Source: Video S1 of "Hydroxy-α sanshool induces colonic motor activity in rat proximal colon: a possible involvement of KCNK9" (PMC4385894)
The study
The authors keep 2-3 cm segments of proximal colon from male Sprague-Dawley rats in an organ bath of warm Krebs solution (34-35°C), and test how compounds from a Japanese traditional medicine, and other drugs added to the bath, affect the movements of the gut wall.

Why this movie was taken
It is labelled "Control", apparently a segment with no drug, and serves to set video images beside the pressure recording. Top: ordinary video of the segment, without stain or fluorescent marker, tied with string at both ends to the input and output ports; scale bar 1 cm. The lumen was loaded to about 4 cmH2O. Bottom: pressure inside the lumen, measured by a catheter transducer at the aboral end; red bars 2 min and 30 cmH2O. A vertical dashed line moves along the trace to mark the current moment. By the 2 min bar the trace covers roughly 6-7 min, so playback is sped up. No clock is printed; the time after mounting and which end is oral are not labelled.

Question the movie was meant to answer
How does the wall of an untreated colon segment move, if at all, and how do its movements relate to the pressure trace?

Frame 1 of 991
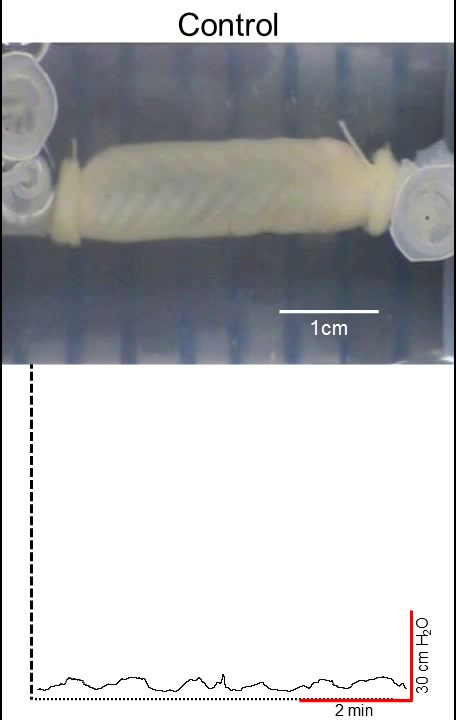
The rat proximal colon is a muscular tube that can move without the brain. Circular muscle narrows it and longitudinal muscle shortens it, while interstitial cells of Cajal set slow electrical rhythms. In other gut preparations, the enteric nerve plexuses sense stretch and coordinate excitation and inhibition, partly through acetylcholine and nitric oxide, into mixing or propulsive contractions. With extrinsic nerves cut, any movement here must come from this local circuitry or from the muscle itself. The experiment asks what that machinery does undrugged under a light fluid load, giving a baseline for later drugs.

At this moment the wall is distended and largely relaxed. The tied segment, nearly 3 cm long and about 1 cm wide, is almost evenly cylindrical, with no contraction ring. The oblique, herringbone-like stripes are probably the mucosal folds typical of this region, seen through a thin, stretched wall.

The cursor has yet to reach the trace, which starts near 3 cmH2O, close to the imposed load. The printed record ahead shows only low swells, roughly one a minute, peaking around 7 cmH2O, plus one brief spike. That predicts weak or local contractions rather than strong, lumen-closing ones, but a single aboral sensor cannot say where they arise or whether they travel.

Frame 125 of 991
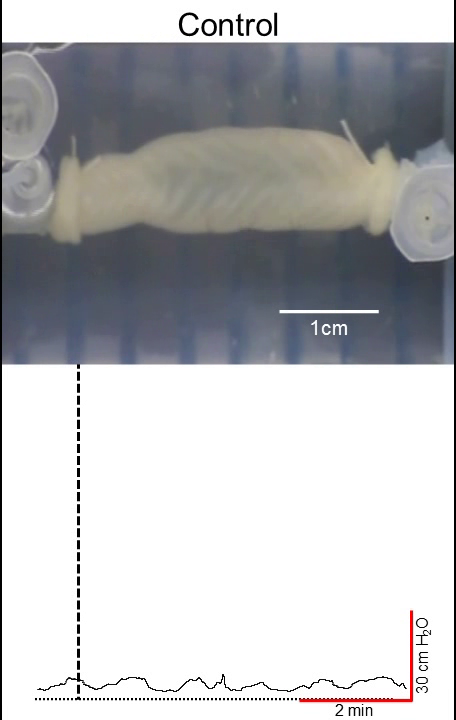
The colon wall is spontaneously active, with circular muscle contracting first near one tied end (the one with the long loose thread), then near the other. The thread-end ring deepens over about 10-15 s by the cursor to 6-7 mm, drifts about 3 mm toward its tie and relaxes. At about 22 s the opposite end starts to narrow into a neck about 6 mm wide, whose shoulder spreads to 8-10 mm from its tie within some 12 s, weakening as it goes; it is now loosening. The contracted wall looks more opaque, probably because muscle and mucosa thicken as they shorten.

The middle bulges as fluid is probably displaced into it, so neither contraction closes the lumen and no deep ring crosses the segment. Both nevertheless shift toward the thread tie, as short-lived propagating contractions would. Fine ripples about 5-6 s apart run along the neck the same way; in whole rat colon, low-amplitude ripples recur 6-12 times a minute (PMC3618275). Pacemaker cells or enteric circuits could produce the slow contractions; the movie cannot separate them.

Pressure rises only from about 3 to 4 cmH2O during the first ring, then swells to about 7 during the second. Local narrowing is thus buffered by the compliant wall, and the trace under-reports movement.

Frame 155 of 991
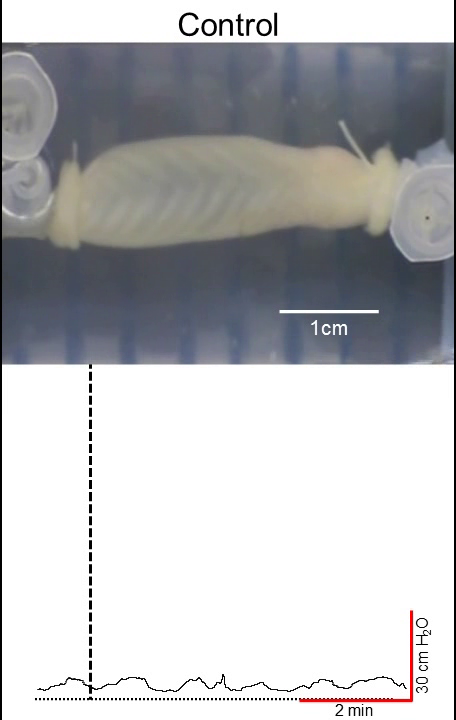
The colon wall relaxes at one end, then contracts at the other, so the order seen earlier is repeating. Circular muscle at the end opposite the long thread lets go first, and its neck refills within about 5 s by the cursor, leaving a nearly even cylinder. Over the next few seconds a faint narrowing, about 1 mm at most, appears step by step along the middle toward the thread end. There the wall turns more opaque and narrows into a shallow ring about 7 mm from its tie. Fluid is probably pushed toward the newly relaxed end, which swells to its widest.

This is the second contraction there, less than a minute after the first, which favours a recurring drive, either slow pacemaker activity or cyclic enteric firing. The faint middle step could be weak recruitment linking the two ends, or the middle may simply empty a little into the relaxed neck. One weak travelling contraction and two separate sites therefore both remain possible, and the lumen stays open throughout.

Pressure falls from about 6-7 to 3-4 cmH2O as the first neck relaxes, and stays low while the new ring forms. The opposite end probably accommodates the displaced volume, so low pressure does not mean a quiet wall.

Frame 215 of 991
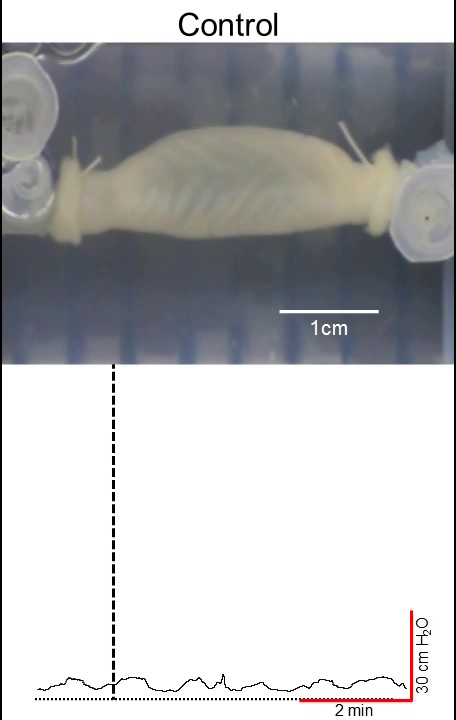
The colon wall completes another cycle: circular muscle near the long-thread end tightens and then yields as the opposite end contracts. The thread-end ring deepens over about 8 s by the cursor into a sharply bordered waist about 6.5 mm wide. It then drifts some 2 mm toward its tie and gradually refills, never moving into the middle. As it loosens, the opposite end narrows within about 8 s into an opaque neck. The middle bulges, probably because both tapered ends are displacing fluid into it.

The opposite end began its last contraction about 60 s ago, so both ends recur in a consistent order. The thread-end waist drifted the same way as in the first cycle, as the tail of a weak wave moving toward that tie would. Two coupled pacemaker regions, or enteric signalling between the ends, including stretch by displaced fluid, could produce the same order.

Pressure stays near 3 cmH2O while the waist is deepest, then climbs to about 5 during the handover. As before, the larger rise goes with contraction at the opposite end, perhaps because less relaxed wall remains to accommodate fluid.

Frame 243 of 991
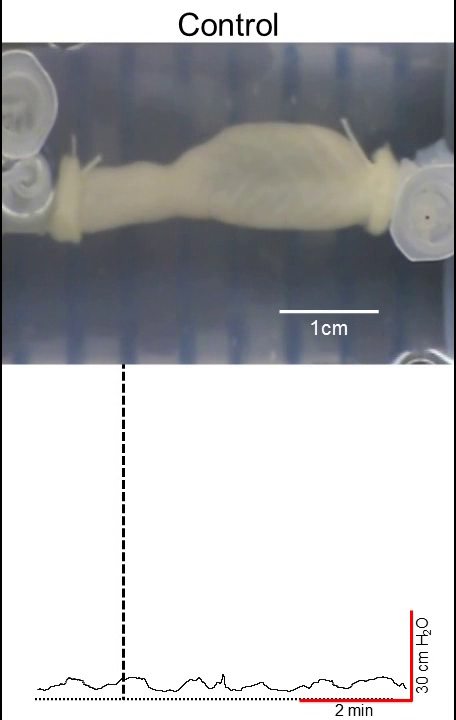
The contraction opposite the long thread is now clearly travelling: circular muscle is recruited progressively along the colon. Over about 10 s by the cursor, the opaque, narrowed wall lengthens until its leading edge reaches 13-14 mm from the tie, advancing at about 0.8 mm/s, with its tightest part, just under 6 mm wide, 8-9 mm in. The wall behind widens slightly but stays narrow, so relaxation lags.

Fluid is probably pushed ahead, as the bulge shifts toward the thread end, whose previously narrowed wall finishes refilling. The segment's visible volume, taking the tube as round, also falls by roughly a tenth, so some fluid has probably left through a port. The receiving wall could be relaxing through inhibitory nerves or simply yielding as its own contraction ends. Enteric reflexes or spreading pacemaker activity could each drive the advance; without oral-aboral labels, it cannot be called forward peristalsis.

Pressure climbs only from about 5 to 6.5 cmH2O, probably because relaxed wall and the open port take up the displaced fluid.

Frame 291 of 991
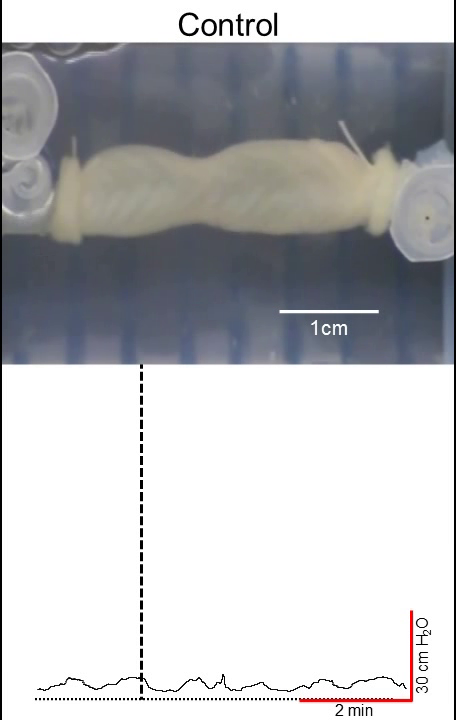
The travelling contraction stalls midway and fades, so fluid is redistributed within the colon rather than swept along its length. Over about 20 s by the cursor, the waist creeps only 2-3 mm further toward the long-thread end, far slower than before, and widens from about 5 to 6.5 mm.

Behind it, circular muscle stays contracted for roughly the first 8 s. It then relaxes, beginning near the tie, and that stretch refills into a second bulge with its folds showing again. The bulge ahead shrinks meanwhile, so fluid probably flows back through the waist, which never closes. Relaxing in the order it contracted suggests each patch of muscle holds tone for a limited time. Excitation probably weakened as it spread; a drop in local enteric drive or in pacemaker coupling could explain this.

Pressure holds near 7 cmH2O despite the refilling, and its fall is only about to begin. Remaining tone in the thread-end half, through active contraction or elastic recoil, may sustain it.

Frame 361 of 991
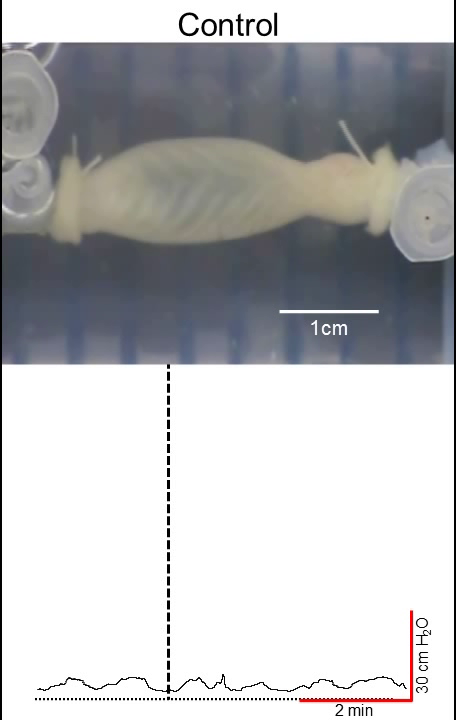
The colon wall finishes one cycle and begins another, with circular muscle contracting near the long-thread end and then starting to contract at the opposite end. Over the first 10 s or so by the cursor, the stalled mid-segment waist relaxes almost completely. While it fades, a shallow narrowing spreads onward through the far half, the thread-end wall turns opaque, and it then sharpens into a new waist 6-7 mm from its tie. This ring stays nearly in place for 10-15 s, open at about 5.5 mm, and begins to drift toward the tie. The rest of the colon swells with its folds spread, probably storing displaced fluid, until the opposite end begins to taper.

The ring could be the stalled wave arriving after a weakly contracted stretch, or a fresh initiation there; the order of narrowing fits the first slightly better. Both ends repeat after roughly 60-70 s, supporting a slow recurring drive, though enteric and pacemaker rhythms both remain possible.

Pressure drops from about 7 to 3 cmH2O as the middle relaxes and stays low despite the new ring. This weakens my suggestion that thread-end tone sustained the earlier plateau; contraction of the opposite half and middle is the likelier source.

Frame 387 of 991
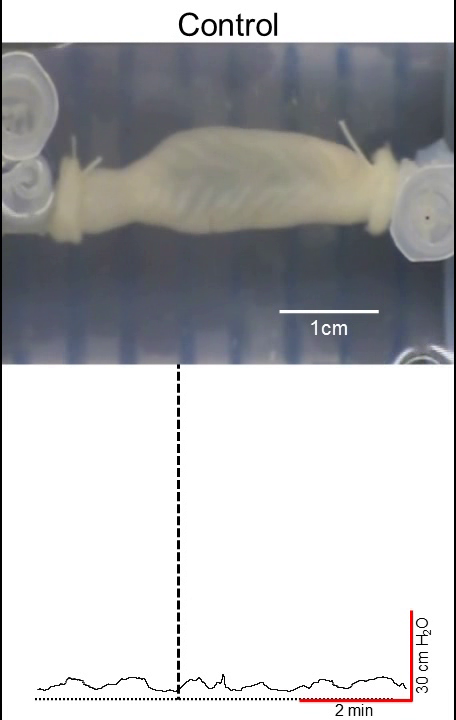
The colon hands contraction from the long-thread end to the opposite end again, so the cycle continues. Over about 11 s by the cursor, circular muscle opposite the thread tightens into an opaque neck, roughly 6 mm wide, whose shoulder advances several millimetres from the tie. Meanwhile the thread-end waist opens from about 6 to 9 mm, and its narrowest point moves 1-2 mm toward its tie before it disappears. It therefore ends by moving off toward the tie, as the thread-end rings before it did, rather than purely in place.

Because one end narrows while the other refills, the wide, thin-walled bulge shifts toward the thread end, probably carrying fluid with it. The advancing shoulder resembles the early stage of the previous travelling contraction, but whether it goes as far is not yet known. Inhibitory nerves could be relaxing the receiving wall, or its own contraction may simply be ending.

Pressure stays near 3 cmH2O and is only starting to rise as the neck becomes established. The reopened thread end probably accommodates the displaced volume at first.

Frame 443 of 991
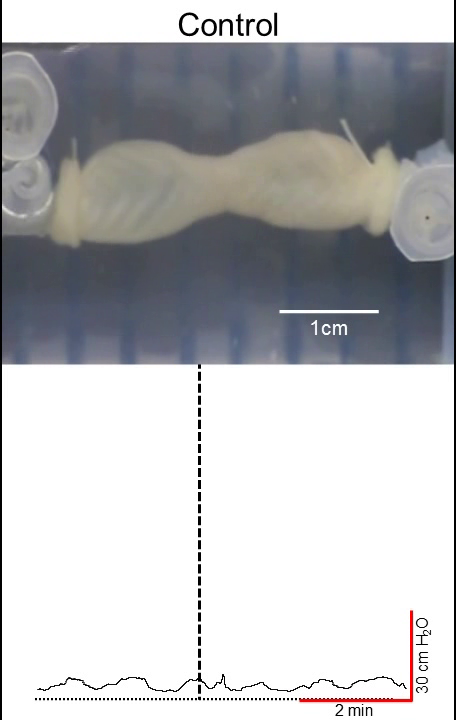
The contraction that began opposite the long thread becomes a second travelling ring, which answers whether the advancing shoulder would go further. Over about 22 s by the cursor, circular muscle constriction moves from roughly 5 mm to 14-15 mm from its tie, about mid-segment. It advances unevenly, slowly at first and then several millimetres in the last few seconds. The ring stays open at about 6 mm.

Unlike the previous wave, the muscle behind relaxes while the ring is still advancing. That wall refills from a narrow neck to about 10 mm wide, its folds reappearing, and the bulge ahead shortens, so fluid probably leaks back through the open ring. Each patch thus contracts and then relaxes in sequence, as expected for a migrating band of excitation, whether carried by enteric reflexes or coupled pacemakers. Transport is therefore probably leaky, mixing contents as well as moving them, though nothing in the lumen marks the flow.

Pressure rises from about 3 to 7 cmH2O, mostly early on, then levels off, probably because the refilling wall takes up displaced fluid.

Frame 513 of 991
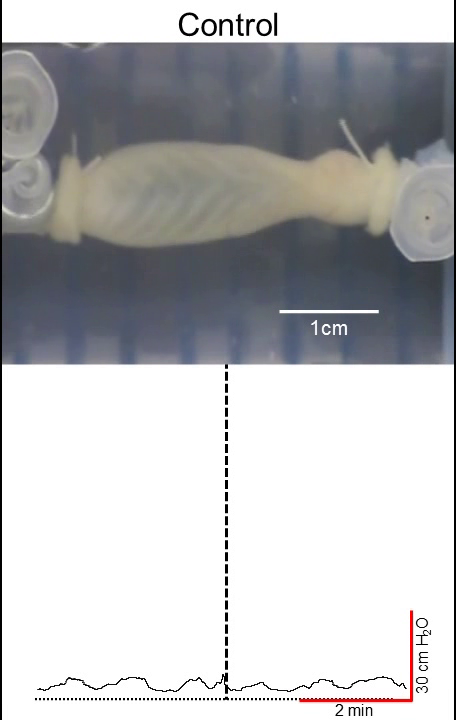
The contraction ring crosses most of the colon this time, with circular muscle recruited in sequence from mid-segment to 6-7 mm from the long-thread tie. It jumps about 3 mm in the first few seconds by the cursor, then slows to about 0.3 mm/s and almost stops. The wall behind relaxes into a long bulge with spread folds, while the pouch ahead shrinks to 7-8 mm wide and turns opaque. Its fluid probably escapes back through the open ring (about 5 mm) or out through the port.

The ring now sits where the earlier thread-end waists formed, about a minute after the last one. This supports reading those waists as late stages of the same kind of wave, with a middle step too weak to stand out.

Pressure falls from about 7 to 3.5 cmH2O during the advance, climbs again to about 5.5, then spikes to about 8 for a few seconds once the ring is parked beside the small pouch. No sudden wall movement accompanies the spike. If the thread end is aboral, the sensor may be feeling that pouch squeezed; a brief contraction out of view or a disturbance remains possible.

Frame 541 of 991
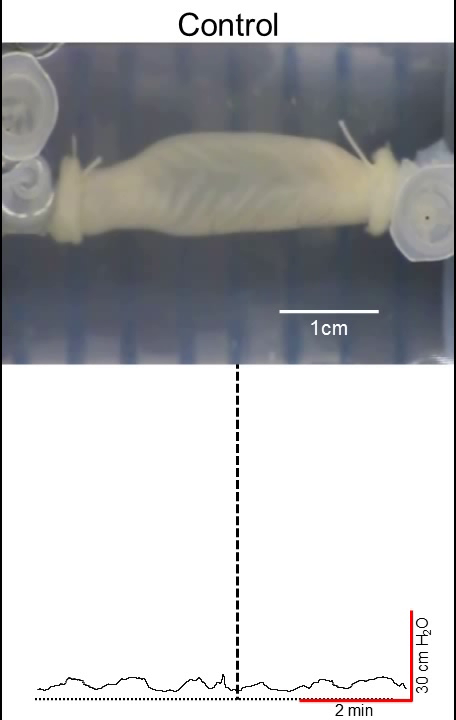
The travelling contraction ends near the long-thread end as the next one starts at the opposite end. Over about 12 s by the cursor, the parked waist reopens from about 6 to 9 mm and merges with the pouch beyond it, its last trace moving toward the tie. Early on, circular muscle at the opposite tie begins to narrow, forming an opaque neck about 7 mm wide. The bulge, probably with its fluid, shifts back toward the thread end, where the last few millimetres stay tapered and opaque.

This is the same handover seen in earlier cycles, but here the thread-end waist is plainly the finish of a wave that crossed the segment. What looked like alternation could thus be the finish and start of successive slow waves in one direction. The new neck begins roughly 70 s after the last, matching the earlier cycles. Relaxation of the old ring might permit the new one, or a fixed rhythm might simply overlap them.

Pressure settles near 3 cmH2O despite the new neck, probably because the reopening wall accommodates the displaced fluid.

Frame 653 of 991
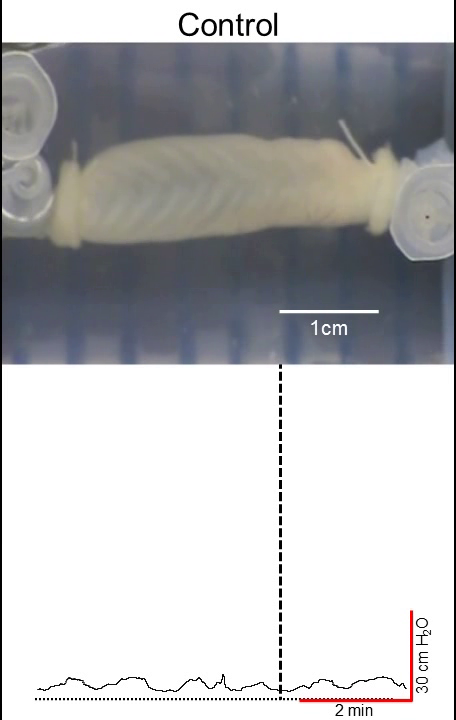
The newest travelling contraction fades early, and the colon relaxes almost fully before the long-thread end contracts again. Circular muscle opposite the thread deepens its neck for about 8 s by the cursor. A waist then moves from about 5 to 8 mm from the tie by 20 s, and on to about 10 mm by 30 s, widening as the muscle behind it relaxes. From there a narrowing of only about 1 mm passes through the middle at roughly 0.5 mm/s, leaving the wall nearly even. Excitation probably fell below what was needed for strong contraction, so the strength of spread varies from cycle to cycle.

Over the last 15 s or so, the thread-end wall turns opaque and narrows mildly out to about 1 cm from its tie. Opacity appears first beside the tie, but narrowing reaches the inner part slightly earlier, following on from the faint middle step. A weakened wave reaching that end is therefore plausible; a separate site remains possible, and some of the faint narrowing could be passive.

Pressure peaks lower, near 5.5 cmH2O, as the waist fades, then returns to about 3 despite the thread-end narrowing. The relaxed remainder probably buffers it.

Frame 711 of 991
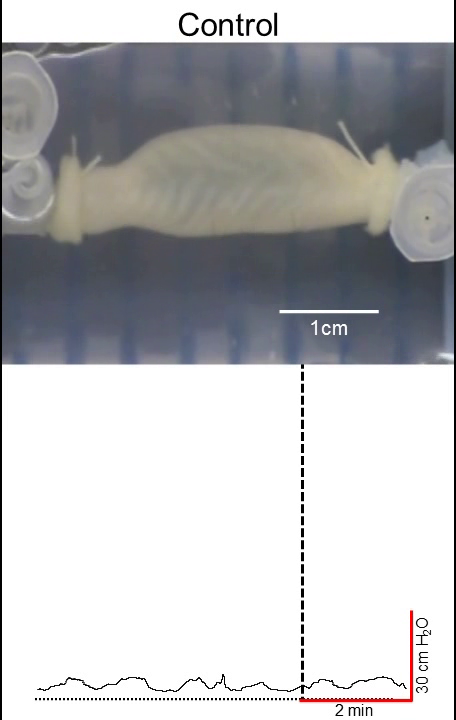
The colon begins another cycle on schedule, with circular muscle opposite the long thread contracting while the thread end is still narrowed. Over about the first 12-15 s by the cursor, the thread-end contraction deepens into an opaque taper within about 1 cm of its tie, and its narrowest part shifts outward until it reaches the tie. The opposite end then tightens within about 8 s into a neck roughly 7 mm wide and 5 mm long. Fluid is probably displaced into the middle, which swells to about 11 mm with spread folds, and the inner part of the thread-end taper refills.

The outward shift gives this thread-end contraction the same direction as the larger waves. The new neck comes about 75 s after the last, although that wave had faded to a trace in the middle. Its timing therefore seems not to need a strong wave crossing the segment or full relaxation at the thread end, favouring an intrinsic rhythm at the initiating end, from pacemaker cells or cyclic enteric firing.

Pressure stays near 3 cmH2O during the thread-end contraction, then rises to about 4 as the neck forms. With both ends narrowed, less relaxed wall probably remains to buffer displaced fluid.

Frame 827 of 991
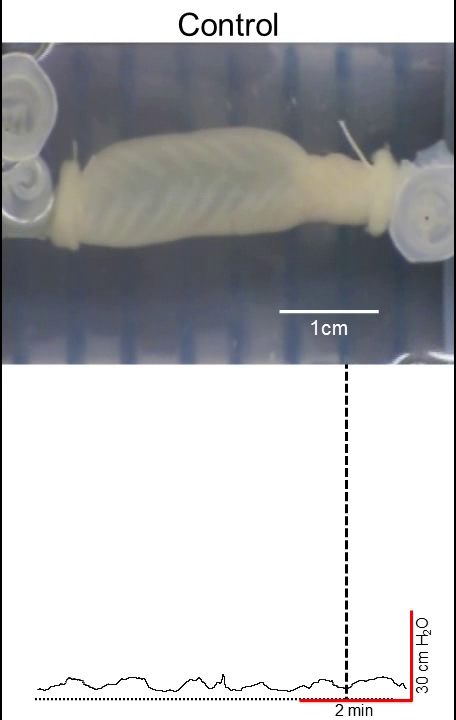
The colon repeats an incomplete cycle: strong contraction opposite the long thread dies near its origin, and a distinct contraction then develops at the thread end. Circular muscle opposite the thread holds a neck for about 16 s by the cursor, its shoulder reaching only about 8 mm from the tie, while fine ripples pass along it every 6-7 s toward the middle. It relaxes to a shallow dent by 24 s and a nearly even cylinder by 31 s. Excitation probably recruited the middle very weakly, as in the previous cycle.

Over the last 16 s, the thread-end wall becomes opaque and narrows to about 7 mm. Its inner border starts about 1 cm from the tie and shifts steadily toward it. Only a sag of about half a millimetre passes through the middle beforehand, too small to tell weak contraction from passive emptying. The thread end nevertheless again follows the neck by roughly 40 s. That suggests coupling, perhaps weak pacemaker or enteric conduction, though similar independent rhythms remain possible.

Pressure peaks near 6.5 cmH2O as the first neck starts to relax, then falls to about 3-4 despite the new contraction, probably because the relaxed, bulging remainder takes up fluid.

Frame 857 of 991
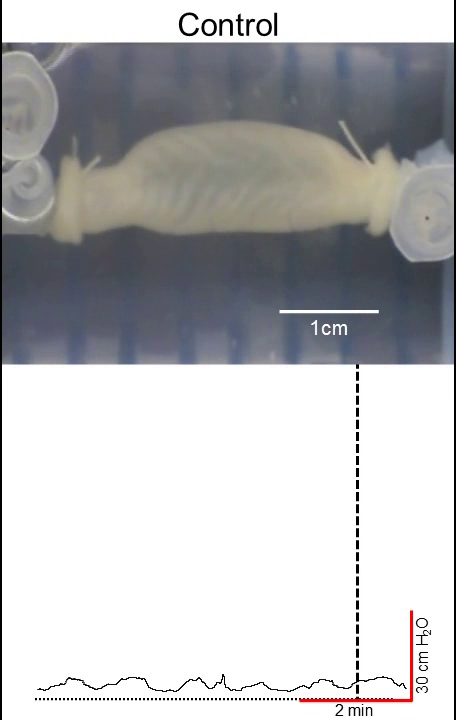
The colon starts its next cycle: circular muscle opposite the long thread contracts before the thread end has finished relaxing. For the first 4-6 s by the cursor, the thread-end contraction holds while its inner border keeps shifting toward the tie. The opposite end then tapers and, within about another 6-8 s, tightens into an opaque neck about 6-7 mm wide and 5 mm long. Meanwhile the inner thread-end wall refills to about 8-9 mm, and only the last few millimetres stay narrow. The middle remains wide, probably receiving fluid from the new neck.

This neck comes about 60 s after the last, although that wave also died early, so the initiating end again keeps its rhythm without a completed wave. Pacemaker cells or cyclic enteric firing could set it. The thread end may relax because its own excitation has ended or because inhibitory nerves are active.

Pressure rises from about 3-4 to 5-6 cmH2O, more than at the previous neck, probably because both ends still hold some tone. Whether this neck will travel is still open.

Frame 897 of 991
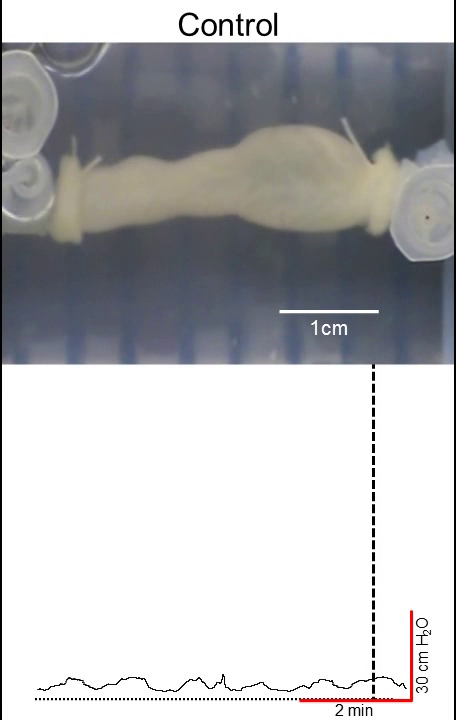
The contraction opposite the long thread now travels strongly, so the colon has recovered full recruitment after two cycles whose strong narrowing ended within about 1 cm of the start. Over about 17 s by the cursor, the leading edge of contracted circular muscle moves from about 6 mm to 16-17 mm from the tie, at about 0.6-0.7 mm/s. The narrowest part, 9-11 mm in, remains open at about 6 mm. The muscle behind keeps most of its tone, regaining only about 7 mm in width, so a long stretch is contracted at once, as in the first travelling wave.

The remaining bulge shortens toward the thread end, whose last few millimetres refill, without becoming wider. Visible volume, taking the tube as round, falls by about a quarter, so some fluid has probably left through a port, though expansion out of view is possible.

The initiating rhythm varied little while the spread did, so the limiting step is probably recruitment along the wall, by enteric excitation or pacemaker coupling. What restored it is unclear.

Pressure rises only from about 6 to 6.5 cmH2O, so even this extensive contraction barely registers, probably because of wall compliance, an open lumen and outflow.

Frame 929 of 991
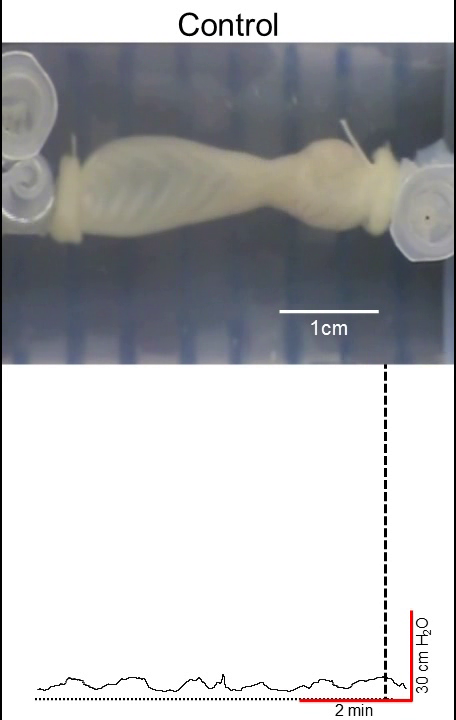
The travelling contraction tightens as it advances, so a long contracted stretch of circular muscle becomes a short, sharp ring. Over about 13 s by the cursor, the narrowest part moves from 9-11 to roughly 19 mm from its tie, at about 0.7 mm/s, and narrows from about 6 to 5 mm, among the tightest so far but still open. Relaxation starts beside the tie after the first few seconds and follows the ring, so the band shortens from behind. The first travelling wave stalled and widened at mid-segment; this one passes it and deepens, so excitation does not always fade with distance.

The relaxed wall refills from about 7 to 10 mm wide with its folds spread, while the pouch ahead shrinks and turns more opaque. Fluid probably leaks backward through the ring, and the pouch's own muscle may be gaining tone. Enteric excitation or coupled pacemakers could move the band.

Pressure stays near 7 cmH2O, rising only slightly, probably because the refilling wall accommodates fluid while the ring tightens.

